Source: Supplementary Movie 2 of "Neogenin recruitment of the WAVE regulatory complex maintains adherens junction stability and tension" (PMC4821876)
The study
The authors use cultured monolayers of Caco-2 cells, a human colonic epithelial line, to ask whether Neogenin, a receptor best known from axon guidance, has a role at adherens junctions, the E-cadherin-based contacts between neighbouring epithelial cells. They lower Neogenin with small-interfering RNA (siRNA) and examine the junctions, the associated actin and the mechanical tension.

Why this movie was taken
It is the knockdown member of a pair; a separate movie shows cells given control siRNA. Here the cells were cotransfected with Neogenin siRNA and a membrane-bound GFP (mGFP, green), which labels the plasma membrane. Nothing else is labelled. It is a single panel of live confocal imaging at the level of the apical junctions between cells. The printed clock runs from 0 to 120 s over 20 frames, so about 6 s per frame (the caption says 6 frame/s, which does not fit this count). No scale bar is visible in the frames supplied.

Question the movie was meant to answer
How does the plasma membrane at the junction between neighbouring cells look and behave over two minutes when Neogenin has been knocked down?

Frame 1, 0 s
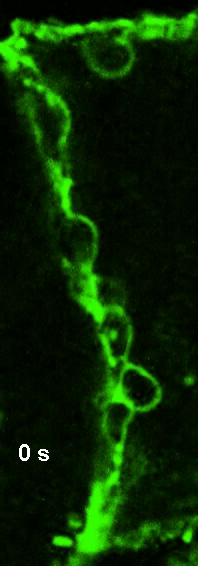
Two neighbouring Caco-2 cells share a junction that runs between vertices where it meets other cell borders. At such contacts, E-cadherin on each cell binds its counterpart on the other, and catenins link it to cortical actin. In healthy epithelia, branched actin supports the contact while myosin II tensions it, keeping the membranes closely apposed along a fairly smooth line. The experiment asks whether that organisation survives the loss of Neogenin. Membrane GFP reports only where the plasma membrane lies; cadherin, actin and tension are not visible.

The border is already irregular at 0 s. Rounded, membrane-bounded bulges interrupt it in series, mostly protruding toward the same cell, and another hangs from the adjoining border near the upper vertex. Their thin rims and dark interiors alternate with thick, intense stretches where membranes are probably apposed, folded or tilted through the optical section. The two cells therefore still seem connected, but unevenly. The bulges could be pockets where the membranes have separated between remaining adhesions, or pressure-driven blebs where one cell's cortex holds its membrane poorly; large vacuoles beside the junction are also possible. One frame cannot distinguish these or show whether the bulges are stable, and attributing them to knockdown requires the control movie.

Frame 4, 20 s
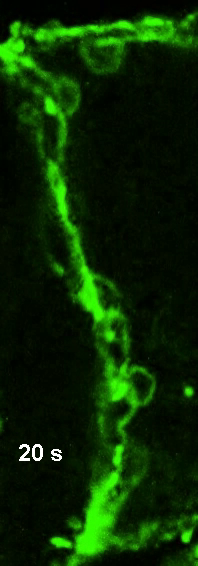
Membrane along this junction is bulging and retracting within 10 to 20 s, while the two cells stay connected. Between 10 and 20 s the broad bulge in the upper middle of the contact collapses, leaving a nearly straight, intense border, as if the membranes had come back together; a faint arc persists on the opposite side. The round bulge lower down shrinks by roughly a sixth in height, and its neighbour nearer the lower vertex buckles inward. Meanwhile a new rounded bulge forms below the upper vertex, a hazy dome at mid-contact gains a thin rim, and a faint bulge beside the lower end takes on a clear outline.

This turnover makes stable vacuoles less likely and favours bleb-like behaviour. In other cells, pressure pushes membrane out where the cortex is weak or detached for about 10-30 s, then actin reassembles beneath it and myosin motors are thought to pull it back [PMC4632591]. Here, probably, cortical support fails locally and recovers out of step along the contact. Transient gaps between adhesions remain possible, and bulges moving through the optical section could account for some of the faint appearances.

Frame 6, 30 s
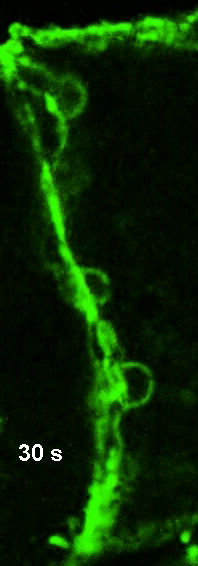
The junctional membrane is rearranged at almost every site between 20 and 30 s, with some bulges collapsing while others grow. The bulge on the adjoining border nearly flattens, the loop between the two mid-to-lower bulges collapses into a dense patch, and the faint bulge near the lower vertex largely disappears. Meanwhile, the rimmed dome at mid-contact becomes a distinct round loop, the bulge near the upper vertex enlarges, and the round lower bulge broadens again to about its starting height, on a wide base.

Opposite changes at neighbouring sites fit local, temporary loss of cortical support better than one change in tension pulling on the whole contact. This step is less secure evidence than the others, though: the whole contact, including the regions by both vertices, changes far more than in any other 10 s, so a small shift of the optical section probably adds to the real movement. Beside the mid-contact loop the intense junction line remains unbroken. A bleb displacing both adherent membranes should open that line, so perhaps one membrane lifts off while the other stays, or only part of the contact's depth bulges within the optical section. Local separation therefore remains plausible, although the cells stay joined.

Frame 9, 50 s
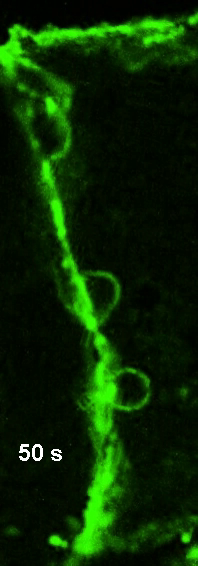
Membrane is swelling at some sites and collapsing at others along a contact that holds. The mid-contact loop grows throughout, its smooth rim moving outward and, between 40 and 50 s, its base spreading along the junction toward the lower vertex until it is about half as long again. Over the same 20 s, the bulge near the upper vertex becomes angular and collapses into a thick, probably folded patch, while the pocket just below it rounds out. Smooth, rounded growth followed by crumpled retraction suggests pressure-driven expansion, then pulling by a rebuilt actomyosin cortex, though neither force is visible.

The round lower bulge barely changes in size and keeps a smooth rim, so a bulge can also pause, perhaps while pressure and cortical resistance balance.

Beside the growing loop the bright junction line stays continuous, which strengthens the idea that only one membrane, or part of the contact's depth, lifts away. Lower down, paired membrane strands draw together and the slit between them narrows, probably by re-apposition, although a shift in the optical section could contribute. The cells remain joined.

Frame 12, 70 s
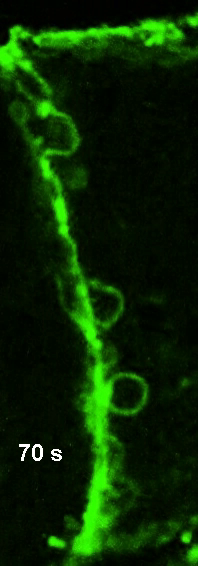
The junction is still remodelling site by site, and bulges on both sides of it suggest that neither cell's membrane is uniformly restrained. The pocket near the upper vertex swells farther into the neighbouring cell, while the crumpled membrane above it resolves into two strands around a slit. At mid-contact the loop stops growing and its base shortens, perhaps as cortex reassembles or adhesion recovers at its edge, while an arc on the opposite side becomes clearer. The lower bulge keeps its size but rounds into an almost complete ring on a narrow base, as membrane held at a neck would do.

Just above that bulge, membrane curls into a hook by 60 s and gives way to a faint disc by 70 s. Similar discs appear near the upper pocket, probably the caps of domes grazing the optical section. This favours bulging through only part of the contact's depth, beside a junction that stays joined. Toward the lower vertex, paired strands merge into one line, consistent with re-apposition, while faint new loops emerge beside it.

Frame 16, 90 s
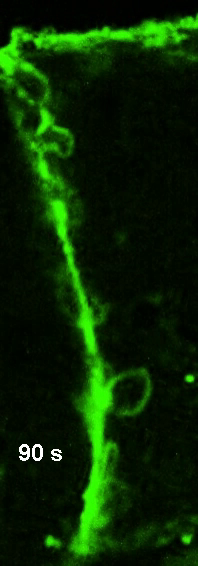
Retraction now dominates along much of the contact, but the sites still act separately. The mid-contact loop shrinks by 80 s and is almost gone by 90 s, leaving a straight, unbroken junction. It therefore completed its rise and fall in roughly a minute, close to the time that blebs in other cells take, about 10-30 s to expand and 1-2 min to be drawn back by a reformed actin cortex [PMC4632591]. The opposite arc fades too, though it could have left the optical section. The faint disc just above the lower bulge resolves into a tiny loop at 80 s and flattens by 90 s.

The upper pocket stays smooth and lengthens until 80 s, then crumples within about 10 s into a smaller, thick-walled lobe beside a dense patch, probably folded membrane. Just above, the slit's outer strand bows into a rounded loop, perhaps as fluid or cytoplasm shifts from the collapsing pocket. Here membrane strands still flank a dark gap, so local separation remains more plausible than at mid-contact.

The long-paused lower bulge does not join the retraction. By 90 s it is drawn out obliquely into a teardrop that reaches slightly farther into the cell, so it is being stretched or pushed out rather than pulled back.

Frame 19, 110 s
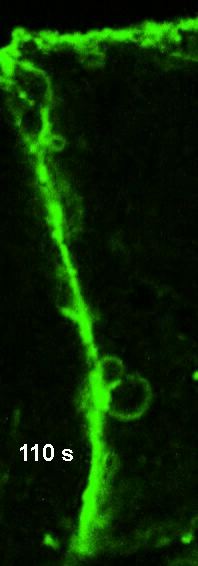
The junction draws in one bulge while inflating others, so its cortical support probably still fails and recovers site by site. The lobe left by the collapsed upper pocket shrinks further, crumpled at 100 s and only a tiny ring at 110 s, consistent with continued pulling by rebuilt actomyosin. The neighbouring slit stays open behind its bowed strand, so the upper contact has not fully re-apposed.

Just above the long-lived lower bulge, a loop rises by 100 s where a small one had flattened by 90 s, and rounds out by 110 s. A faint ring likewise shows at 100 s on the adjoining border, close to where the first large bulge there collapsed, and is smaller by 110 s. Bulging can therefore recur at or near the same place, which suggests that some stretches of cortex stay weak after a bulge has gone. The lower bulge itself relaxes from its teardrop shape to a round one without shrinking, so pressure probably still holds it open, and a short, intense membrane strand now separates it from the new loop.

Mid-contact remains straight and closed. At the foot of the vanished mid-contact loop, a small knob extends into a spike toward the opposite cell, with a faint arc of membrane rising from it. It may be a fold or the edge of a bulge cut obliquely; membrane label alone cannot show whether actin drives it.

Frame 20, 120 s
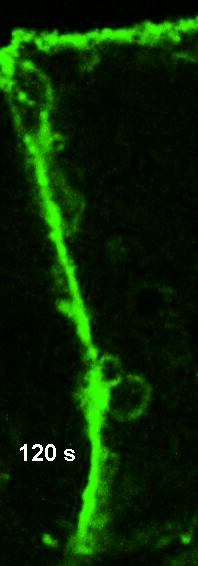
The junction ends the two minutes still joined but not settled. The small loop above the long-lived lower bulge, round at 110 s, now has an uneven, fainter rim and is slightly smaller, so its cortex may already be pulling it back. The large bulge beside it hardly changes. It has outlasted the full rise and fall of the mid-contact loop, so it may be a stalled bleb or a more stable pocket.

The spike on the opposite side shortens into a blunt, thick stub, which fits gathered membrane better than a growing actin-driven protrusion. Above mid-contact, a faint membrane sheet gains a clearer, angular outline beside an unbroken junction, perhaps a shallow bulge entering the optical section. The upper slit remains open.

Overall, these membranes bulge and retract independently along a contact that holds, consistent with patchy cortical support. A control-siRNA contact filmed for the same two minutes keeps a nearly straight, only slightly fluctuating border without such a series of large bulges, which supports a link to Neogenin loss. Fixed Neogenin-depleted Caco-2 layers also show bleb-like structures at their contacts [PMC6411945]. One contact per condition cannot settle it, and this label says nothing about actin or tension.

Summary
At epithelial contacts, E-cadherin holds neighbouring membranes together while cortical actin and myosin II support and tension them. In these Neogenin siRNA-treated cells, the membrane bulges and retracts site by site while the contact holds. At 0 s, rounded bulges interrupt the junction along much of its length. By 20 s, the broad bulge in the upper middle has collapsed. A mid-contact loop becomes distinct at 30 s, grows through 50 s, is shrinking by 70 s and is nearly gone by 90 s, beside an unbroken junction line. The upper pocket swells until 80 s, then crumples to a tiny ring by 110 s. The lower bulge lasts throughout, and a small loop that had come and gone above it rises again by 100 s. By 120 s, much of the contact is straighter, though the upper slit remains open. Smooth swelling then crumpled retraction suggests blebbing where cortical support fails and actomyosin later rebuilds, but neither actin, myosin nor pressure is visible.

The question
After Neogenin knockdown, the junctional membrane is irregular and dynamic. Rounded bulges form, pause and collapse over tens of seconds, largely out of phase with one another, yet the two cells stay joined. The frames at 0, 30, 70 and 90 s show this best, and 120 s shows that the activity has lessened a little but not stopped. The companion control-siRNA contact stays close to a straight line for the same two minutes and raises no such series of large bulges, so the behaviour is not simply that of every labelled contact. Fixed Neogenin-depleted Caco-2 layers also show bleb-like structures at contacts [PMC6411945]. The movie answers the descriptive question clearly for this one contact. It answers only partly what the bulges are: blebs fit best, but local membrane separation remains possible. Comparing one contact with one control supports a role for Neogenin loss without proving it, and the membrane label cannot show that actin or tension changed. That needs more junctions and direct measurements.

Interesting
First, most large bulges protrude toward the same cell. The two cells may differ in pressure, cortical strength or knockdown, or only one may carry the label. I am confident of the bias here, but not of its cause. Mosaic cultures with differently coloured membranes and a Neogenin stain would show whose membrane moves.

Second, the lower bulge outlasts its neighbours. It shrinks over the first 20 s, broadens again by 30 s and then keeps its size, apart from a brief teardrop shape at 90 s, beside a dense membrane patch. It may be a stalled bleb, a pocket held by a narrow neck, or a vacuole. Its persistence is clear; its nature is uncertain. Fast z-stacks with an extracellular dye and an actin reporter could distinguish these.

Third, the contact is straighter at 120 s than at 0 s: the path along it falls from about 17% to about 9% longer than the straight line between its ends, against about 6% in the control. The cortex may be recovering, perhaps in bouts, but focal drift or light exposure could also contribute, and the contact changes abruptly along its whole length between 20 and 30 s, as a shift of the optical section would make it do. I have low confidence in recovery. Longer volumetric imaging with actin and myosin II reporters, at varied light doses and alongside controls, would test it.

